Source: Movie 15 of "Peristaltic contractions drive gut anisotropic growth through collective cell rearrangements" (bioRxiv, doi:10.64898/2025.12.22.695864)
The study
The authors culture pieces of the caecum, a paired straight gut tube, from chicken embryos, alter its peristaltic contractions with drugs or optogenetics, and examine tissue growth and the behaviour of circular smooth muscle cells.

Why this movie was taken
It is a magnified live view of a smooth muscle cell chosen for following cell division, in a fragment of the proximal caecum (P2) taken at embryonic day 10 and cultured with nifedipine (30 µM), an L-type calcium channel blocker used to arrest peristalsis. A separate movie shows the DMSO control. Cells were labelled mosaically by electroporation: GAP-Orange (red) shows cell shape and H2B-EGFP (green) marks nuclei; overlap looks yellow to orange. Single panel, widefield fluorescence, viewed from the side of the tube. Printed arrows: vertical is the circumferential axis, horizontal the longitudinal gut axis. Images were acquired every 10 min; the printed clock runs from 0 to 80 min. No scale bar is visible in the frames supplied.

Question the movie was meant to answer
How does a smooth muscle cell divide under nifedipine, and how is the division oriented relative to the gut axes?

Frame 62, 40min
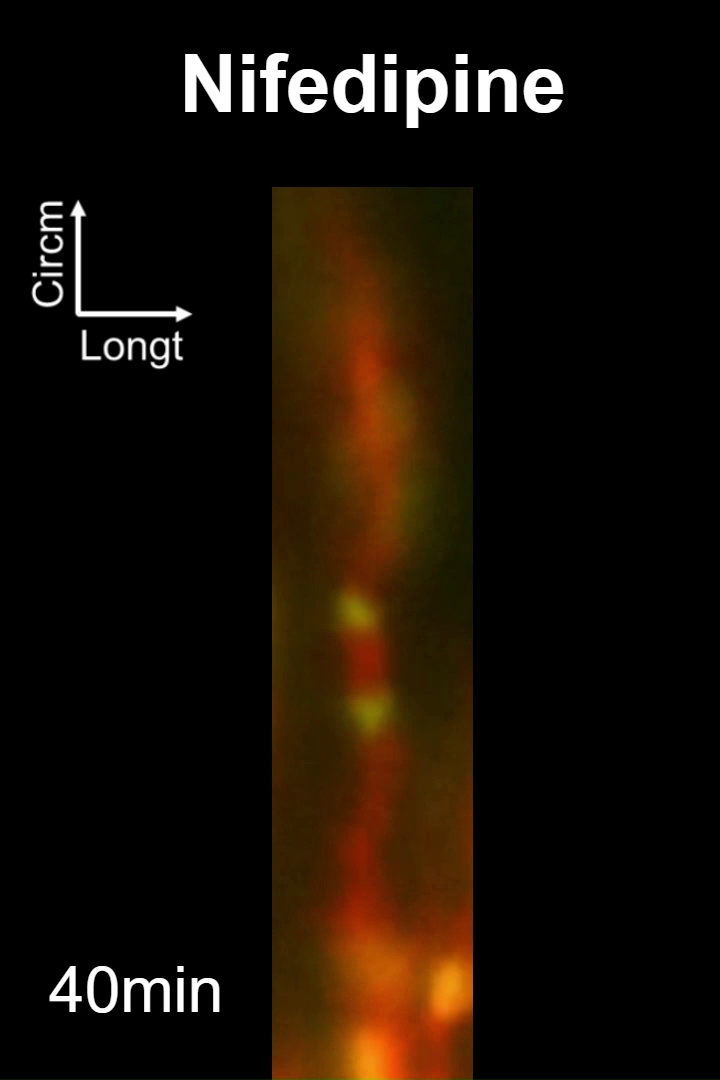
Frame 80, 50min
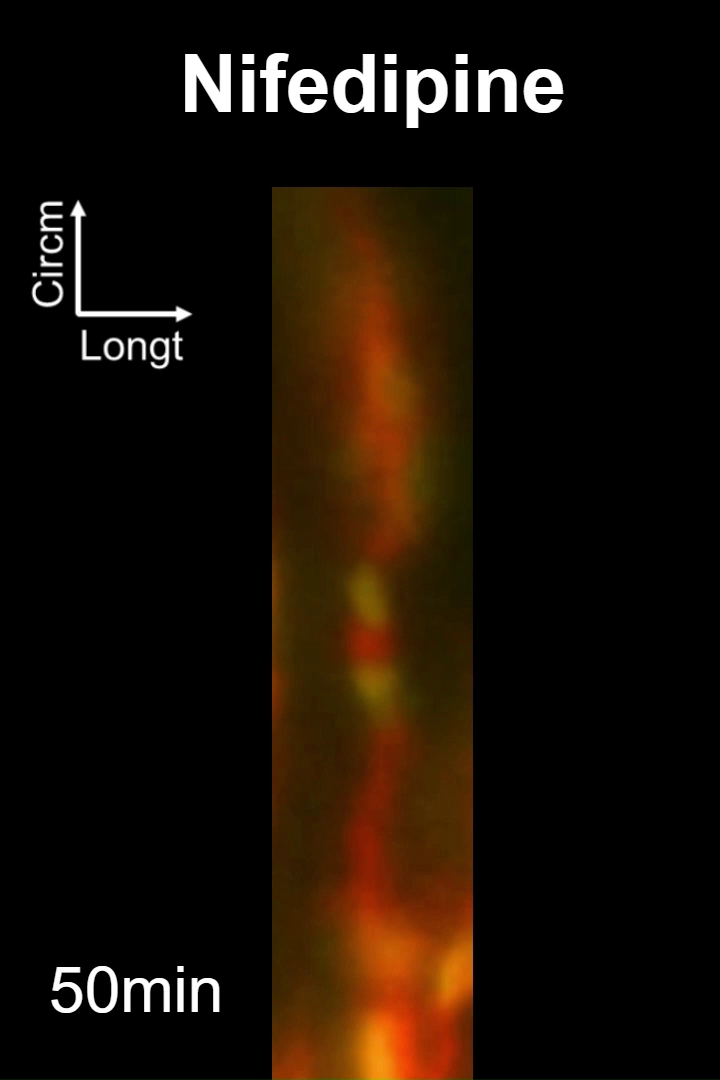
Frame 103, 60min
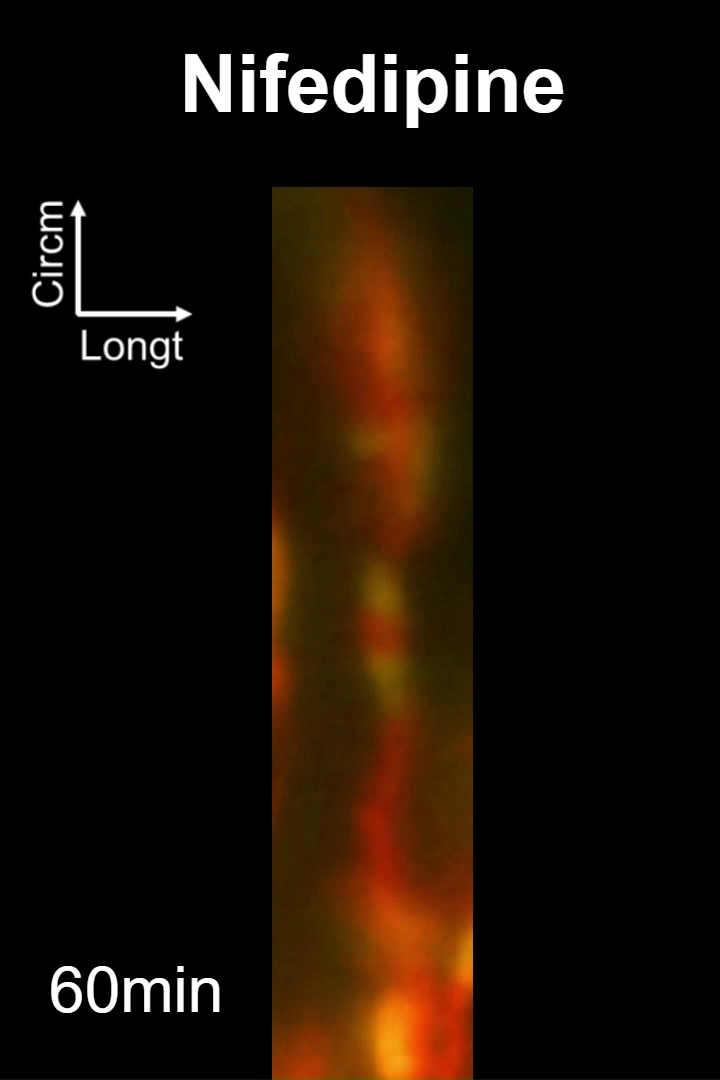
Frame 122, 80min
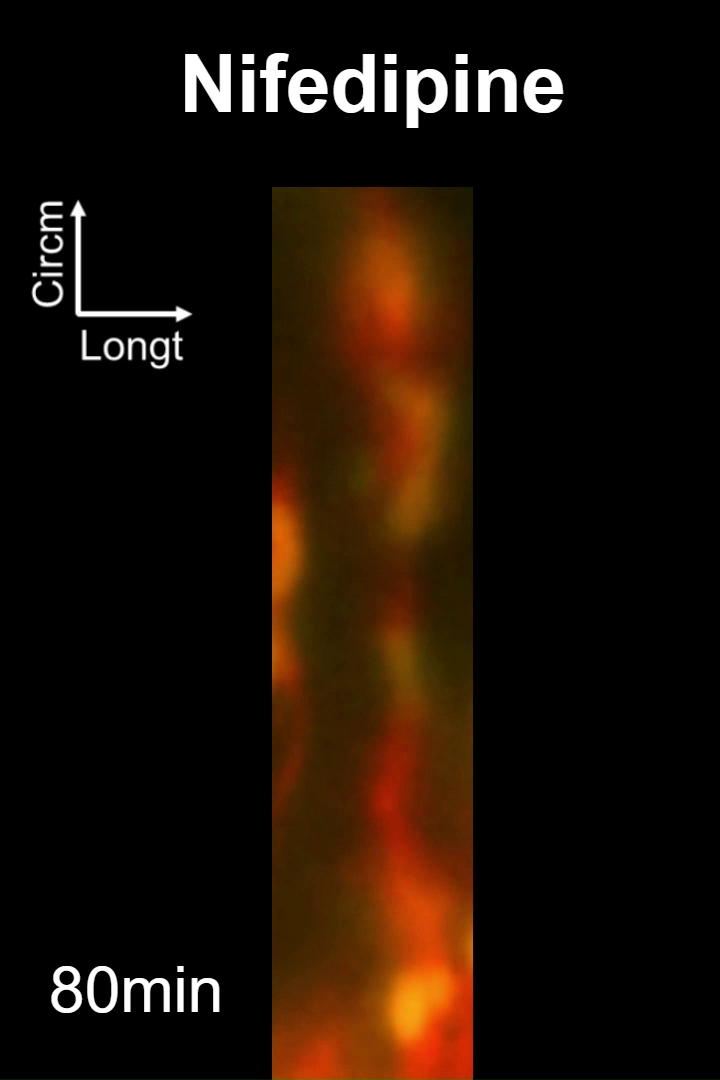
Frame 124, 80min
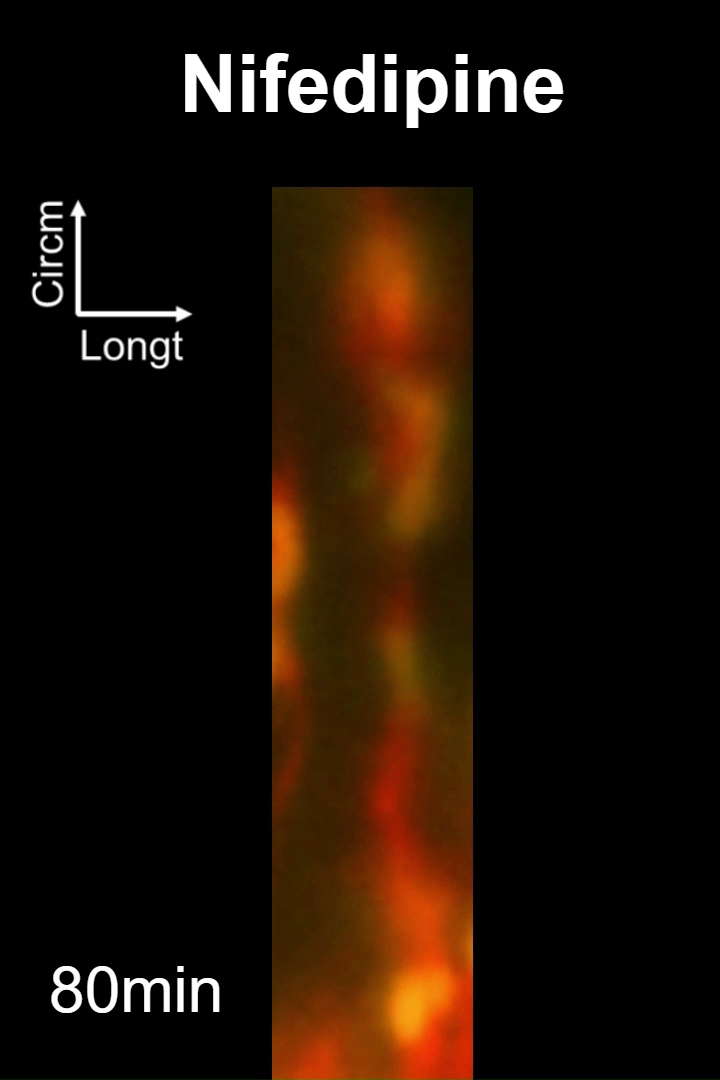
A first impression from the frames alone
A second probable circumferential division, in a cell lying alongside the file. Frames: a faint patch beside the upper strand at 50 min becomes a narrow H2B-EGFP bar along the longitudinal axis at 60 min. At 70 min two small masses lie on either side of the bar's former position, within about 15 degrees of the circumferential axis. Their midpoint nearly coincides with the bar, which favours anaphase over two unrelated nuclei coming into focus. Their separation is similar to, or slightly larger than, that of the followed cell's sisters at 40 min. The lower mass lies off the GAP-Orange strand with little membrane signal of its own, so this is probably a side-by-side neighbour rather than the next cell in the file. Inference: two nearby cells enter anaphase about 30 min apart and both divide around the ring under nifedipine. This could reflect shared lineage, a local mitogenic or mechanical cue, or chance in a region chosen for mitosis. An existing side-by-side neighbour also shows that circumferential divisions need not build only a single file.

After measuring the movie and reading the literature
A neighbouring cell also divides around the tube
In the movie chosen to show one gut muscle cell dividing, a dimmer labelled nucleus about 24 µm away very probably also lines up its chromosomes and splits in the same around-the-tube direction about 30 minutes later (1 extra event in 1 movie), but one such close pair is easily explained by chance.

What could not be tested comes first: there is no z-stack, no clonal label and no second nifedipine specimen, and the two daughters could not be followed as a pair after 70 min, either here or in the wider movie.

Circular muscle cells of the embryonic caecum lie around the tube, and the source paper reports that they divide along that direction with or without peristalsis. This movie was cropped around one such cell. The first reader noticed that a second, fainter nucleus nearby might also divide.

It very probably does: one extra event in one movie. At 60 min a compact EGFP bar lies 10 degrees off the gut axis. At 70 min it is gone and two masses of equal brightness and area lie above and below, 15 degrees from circumferential. Among nine bar-to-pair candidates in the movie, only this one and the followed cell have daughter sites that were empty before; longitudinal and time-reversed controls give none. Some measurements are less kind. The midpoint lies 3.5 px from the bar raw but 7-13 px after drift correction, the faint precursor is clear only at 50 min, and the summed signal rises by 25%.

The added interpretation is weaker. Movie 15 is a crop of Movie 13 from about 2 h, which let me ask how often divisions neighbour one another. By eye I accept about eight vertical divisions there, including a third in this column. With the observed times, chance puts another division in this crop in 20% of draws, or 3% if divisions were spread evenly; two tests that include the third give about 4%, with limits chosen afterwards. None of the two DMSO movies shows a close pair, though they test this poorly. Chance within a shared period of division is enough.

"Side by side" is not established: one mass overlies the red strand, the other lies about 5 µm aside, and widefield gives no depth. Cell type is inferred too, since some interstitial cells are labelled. Cause of orientation and timing is untested.

The paper already holds the biology. Figure 4e reports circumferential division under nifedipine, and the last panel of Figure 4d shows this second bar faintly, without an asterisk, just before it separates. I found no mention of it in the passages searched. Division along the long axis of elongated cells in 3D is also known (PMC4872764).

What is left is one unannotated extra example of what the paper claims. It does not show coupling between neighbours; that would need z-stacks, clonal labels and several specimens.

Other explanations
1. Two unrelated nuclei coming into focus as the bar leaves: for, no z-stack, daughters lost after 70 min, corrected midpoint offset 7-13 px; against, equal brightness and area, both plate-like, 0 matches in either control. About 0.07.
2. The bar is an arm of the adjoining nucleus, or debris: for, it touches that nucleus at 60 min and a similar hook is seen at 80 min; against, at 70 min that nucleus persists while two separate masses lie beyond the bar. About 0.03.
3. Shared lineage or local cue coupling the divisions: for, a third division in the column, evenly-spread-time chance 3%, post hoc P 0.04; against, 20% by chance at observed times, no clonal labels, 0 of 2 DMSO movies. About 0.2 given a real division.
4. Splice, compression or clock artefact: changes follow the 10 min steps apart from small ones at frames 80, 105 and 106, and the same bar is printed in Fig. 4d. Very unlikely.
5. Side-by-side neighbour rather than next in the file: cannot be told. Upper mass on the red strand (red 149), lower off it (red 81); about 5 µm sideways, no depth.

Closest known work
Nearest, opened: the source preprint 10.64898/2025.12.22.695864 (not in PMC): same direction, drug and specimen. Left as new: only this one unmarked cell.
PMC4872764 (opened, passages read): elongated cells in 3D collagen divide along their long axis; different cells and setting, but it predicts this orientation.
PMC8664829 (opened, passages read): mouse intestine, radial versus longitudinal mitoses scored in fixed tissue; no live circular-muscle divisions in the passages read.
PMC6299096 (not opened, abstract opening only): sister-cell correlations in intermitotic time; relevant only to the lineage idea.

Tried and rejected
First crop cut off the panel's left edge; redone (then 10). First location script timed out or died with no output, another failed on a missing module. First division detector was dominated by clock digits; relaxed and masked: Movie 13, 16 vertical versus 2 horizontal above score 5, but only about 8 of the 16 look like divisions; the followed cell ranked third (23.3). It also proposed the present event (score 5.7, rank 13), where many candidates are false, so it is not counted as independent support. Movie 12 failed the control (27 vertical, 49 horizontal), so no rate is claimed. Uniform-time test of the 8 events gave P 2e-5 but is confounded by detectability and a focus change near t24-25. Following the daughters in Movie 13 failed.

